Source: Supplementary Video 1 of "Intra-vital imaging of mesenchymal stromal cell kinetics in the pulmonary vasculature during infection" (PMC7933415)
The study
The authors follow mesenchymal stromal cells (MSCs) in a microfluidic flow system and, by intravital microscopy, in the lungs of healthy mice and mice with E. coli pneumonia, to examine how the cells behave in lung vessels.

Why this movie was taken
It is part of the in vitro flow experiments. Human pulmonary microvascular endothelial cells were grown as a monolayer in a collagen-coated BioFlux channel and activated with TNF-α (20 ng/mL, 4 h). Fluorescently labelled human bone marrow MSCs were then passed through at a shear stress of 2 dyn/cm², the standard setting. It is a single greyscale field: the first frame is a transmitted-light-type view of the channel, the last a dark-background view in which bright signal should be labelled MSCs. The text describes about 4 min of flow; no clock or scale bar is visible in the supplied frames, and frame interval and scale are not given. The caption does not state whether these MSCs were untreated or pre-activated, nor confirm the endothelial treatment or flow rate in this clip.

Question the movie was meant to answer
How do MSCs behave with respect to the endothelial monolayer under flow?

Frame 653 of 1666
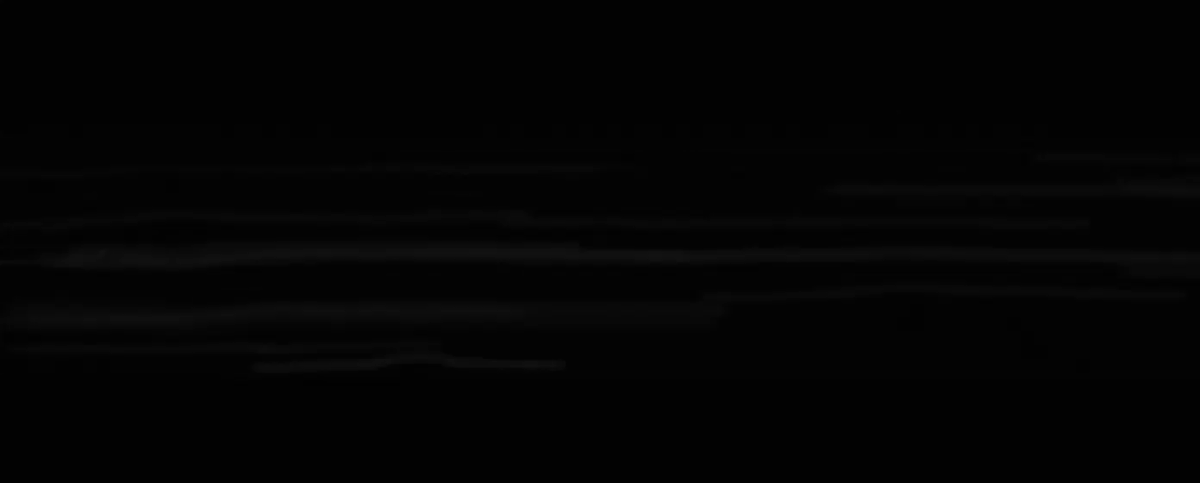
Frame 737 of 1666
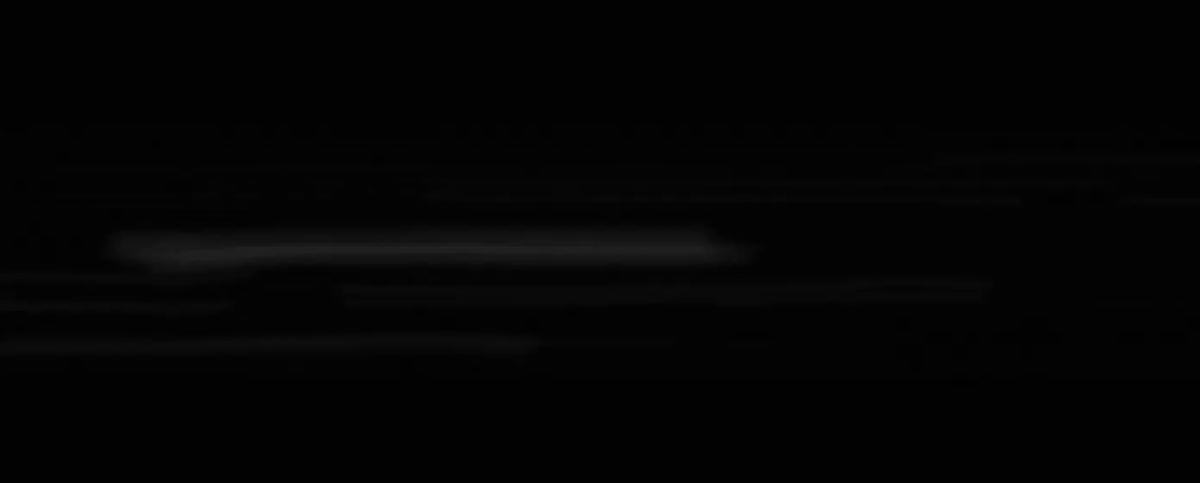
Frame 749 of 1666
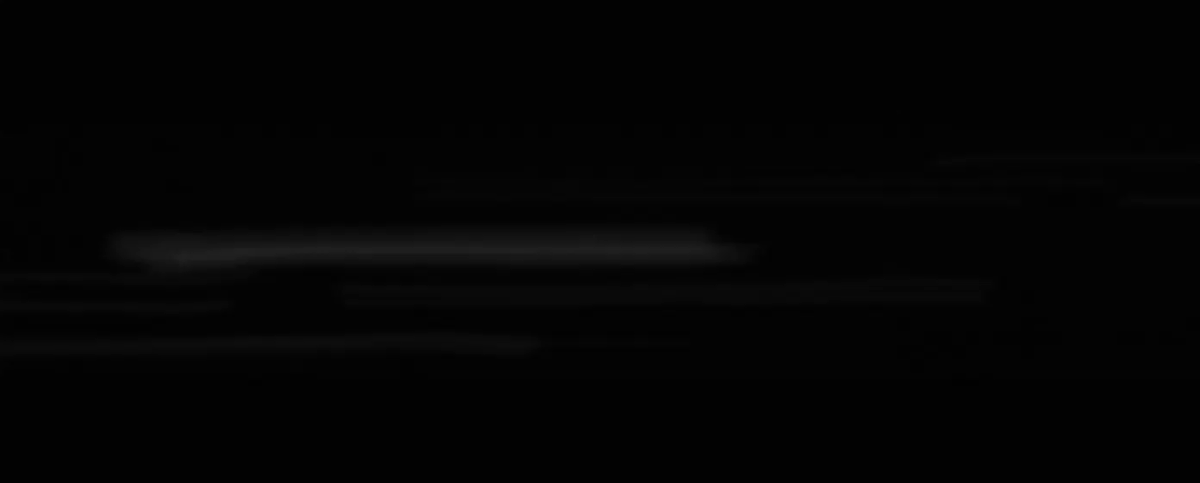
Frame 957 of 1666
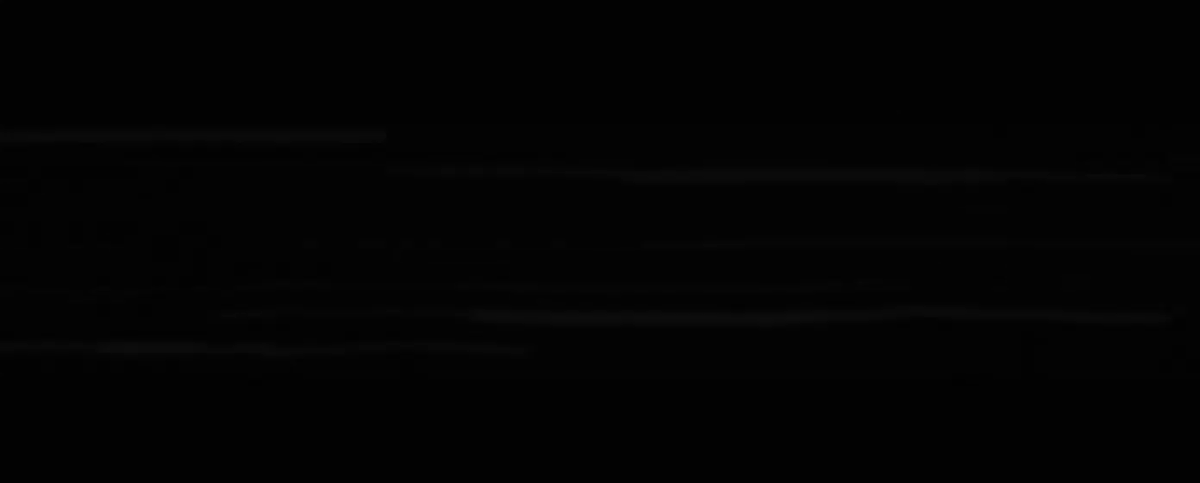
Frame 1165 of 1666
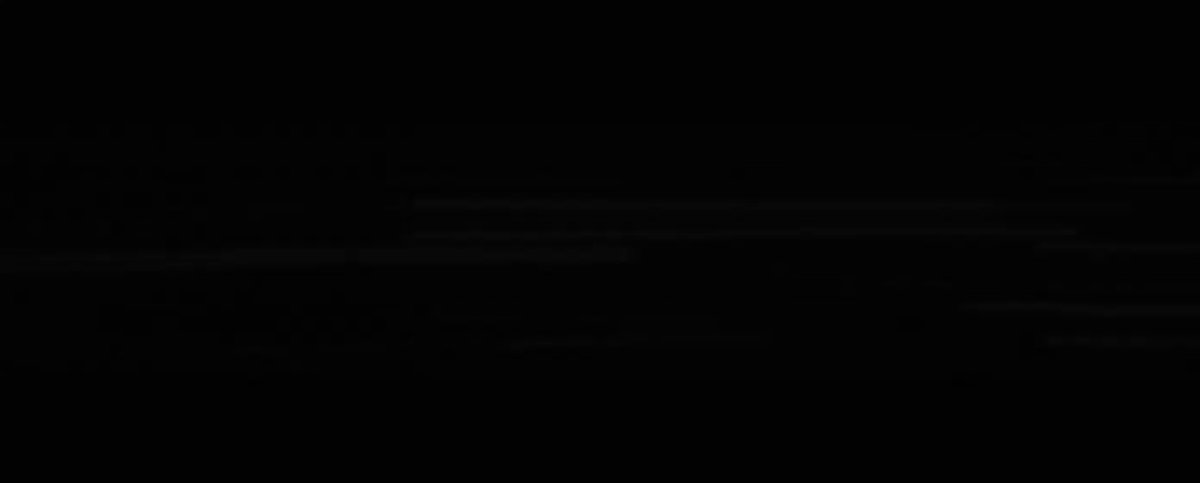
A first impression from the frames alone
One labelled MSC is held on the surface, creeps for three exposures, then is torn free. The frames show a compact bright signal staying near one place (clear at frame 899) while other cells streak past. The notes record uneven creep of about 2% of the field per exposure, then a path that starts at the spot and covers about 40% of the field, with matching total light. It is the only clear hold in the movie. Slow creep ending in sudden release would fit short-lived bonds, perhaps VLA-4 with VCAM-1, but that is inference. The resident body immediately upstream makes a mechanical snag, or shelter in its slow wake, equally plausible.

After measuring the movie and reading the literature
One stem cell briefly drags along the surface
In a movie said to show stem cells sweeping past a vessel lining without sticking, one object out of roughly 400 passages slows about twenty-fold for three exposures, creeps, and then returns to full speed; what slowed it was not tested.

Limits first. This is 1 event in roughly 400 passages in 1 movie. No short-exposure, bead or blockade data exist, and no second MSC flow movie, so cause and mechanism are untested.

The movie is offered as evidence that MSCs pass over activated lung endothelium without rolling or sticking. In one episode, an object does not simply pass. Displayed frames repeat; frames 883-922 are four exposures. Cells normally smear over about 40% of the field or more. Here a compact spot has centroids x = 415, 439 and 463 px, creeping 23-24 px per exposure, about 5% of its speed after release. Next, a 475-px streak starts where the spot ended, with similar light (17,985 against 18,084 and 19,563). A tail also shows arrival from upstream. So one object arrives, drags and leaves. 'Torn' is interpretation, and 'uneven' is only weakly supported: two dwell points fit the middle exposure barely better than even creep (R2 0.995 against 0.985).

A scan of 103 exposures finds no other hold. Video 2 monocytes are held in many places, so capture is visible when present.

What slowed it? Brief contact with the surface is the best inference. The path overlies a resident body seen in the opening view, and the stall begins 15-25 px beyond it. I first gave that more weight than it deserves. Zones behind such bodies cover 9-15% of the channel; only 1 of about 35 crossings near this body stalled; and its presence at frame 883 cannot be checked, since background is lost after about frame 97. The object slowed modestly over the body, consistent with a graze. Shelter in the wake alone is unlikely because the slow phase runs some 80 px further. Snagging, short rolling and a tether all remain open, and nothing identifies VLA-4 or VCAM-1. The small spot (FWHM 11 px) may be a small cell or fragment rather than a whole MSC.

The paper does not report the event; it says MSCs did not roll and no single MSC adhered. Fig 2A shows a different, stuck cluster; Fig 1 is static; Supplementary Fig 2 panels could not be displayed. Its conclusion survives.

The nearest opened paper, PMC11762871, already shows human MSCs interacting over tens of micrometres under flow; capture downstream of adherent cells is known for tumour cells. What remains is a single released contact in a movie presented as showing none: a minor qualification of an absolute negative, of modest interest.

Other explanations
Rivals 2-5 are forms or modifiers of 'contact' and overlap; their figures are not additive.

1. Shelter in the body's wake alone (about 8%). For: stall starts just downstream; modest slowing over the body. Against: the slow phase runs to x about 470, some 80 px or 8-9 body radii, without recovery; another streak in the same row is not slowed, though its height is unknown.

2. Snag on debris or rough, uncovered substrate (about 30%). For: dark rounded bodies are visible and the monolayer is not resolved. Against: other cells in the lane do not stall there. Not excluded.

3. Short receptor-mediated rolling (about 25%). For: steps of 23 and 24 px; even creep fits 898 at R2 0.985. Against: n = 1, no blockade; the two-dwell fit is slightly better.

4. Membrane tether (about 12%). For: creep then abrupt release. Against: no tether visible.

5. Fragment or small contaminating cell, not a whole MSC (about 20%). For: FWHM 11 px, about 7-14 um, below the stated 20-50 um. Against: light similar to another streak in the lane.

6. Overlapping streaks (<1%). Against: the real overlap at 418 equals the sum of its neighbours; the hold is 10-20 times brighter than streaks.

7. Static artefact or compression (<1%). Against: it moves, with entry and exit streaks.

8. Flow pause: excluded; other streaks stay long in the same exposures.

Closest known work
Nearest, opened: PMC11762871. Human bone marrow MSCs on TNF-a HUVEC plus CXCL12 at 0.35 dyn/cm2 interact for about 25 um (up to 60 um) before arrest; some Rap1-depleted cells interact without arresting in the field. Same: interaction over tens of um under flow. Differs: higher nominal shear, pulmonary endothelium, no chemokine stated, release rather than arrest. What is left as new: one such brief, released contact in a movie presented as showing none.
PMC3182247, opened: mouse MSCs on aortic endothelium, no capture or rolling in 4 min of continuous flow; cites human MSC rolling on HUVEC at 100-500 um/s. Same assay type, opposite outcome for this one cell.
PMC4140774, opened: hMSC roll and adhere in chick CAM arterioles, reduced by alpha4 or SLeX blockade; lowest static adhesion to dermal microvascular endothelium. Same behaviour; other vessel, in vivo.
PMC3281875, opened: tumour cells captured on the downstream side of adherent neutrophils. Similar geometry; other cells.
PMC3656870, opened: monocyte tethers on VCAM-1; analogue only.
Rüster et al. 2006 not opened; known through these papers.

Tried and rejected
Second hold at frame 418 (x 48-81): overlap of two streaks. Site-wide slowing in the lane: none; mean light excluding the hold is 44.7-49.8 at x 380-480 against 46.9-52.0 elsewhere. Resident bodies as a general cause of stalls: 1 stall in about 1,617 axis crossings. Registration after frame 97: fails, no background signal. Stepwise motion in 898: only marginally favoured. My earlier statement of near-free speed over the body is withdrawn: 262-359 px per exposure is a modest slowing. Absolute speed abandoned: clock absent and scale conflicting.

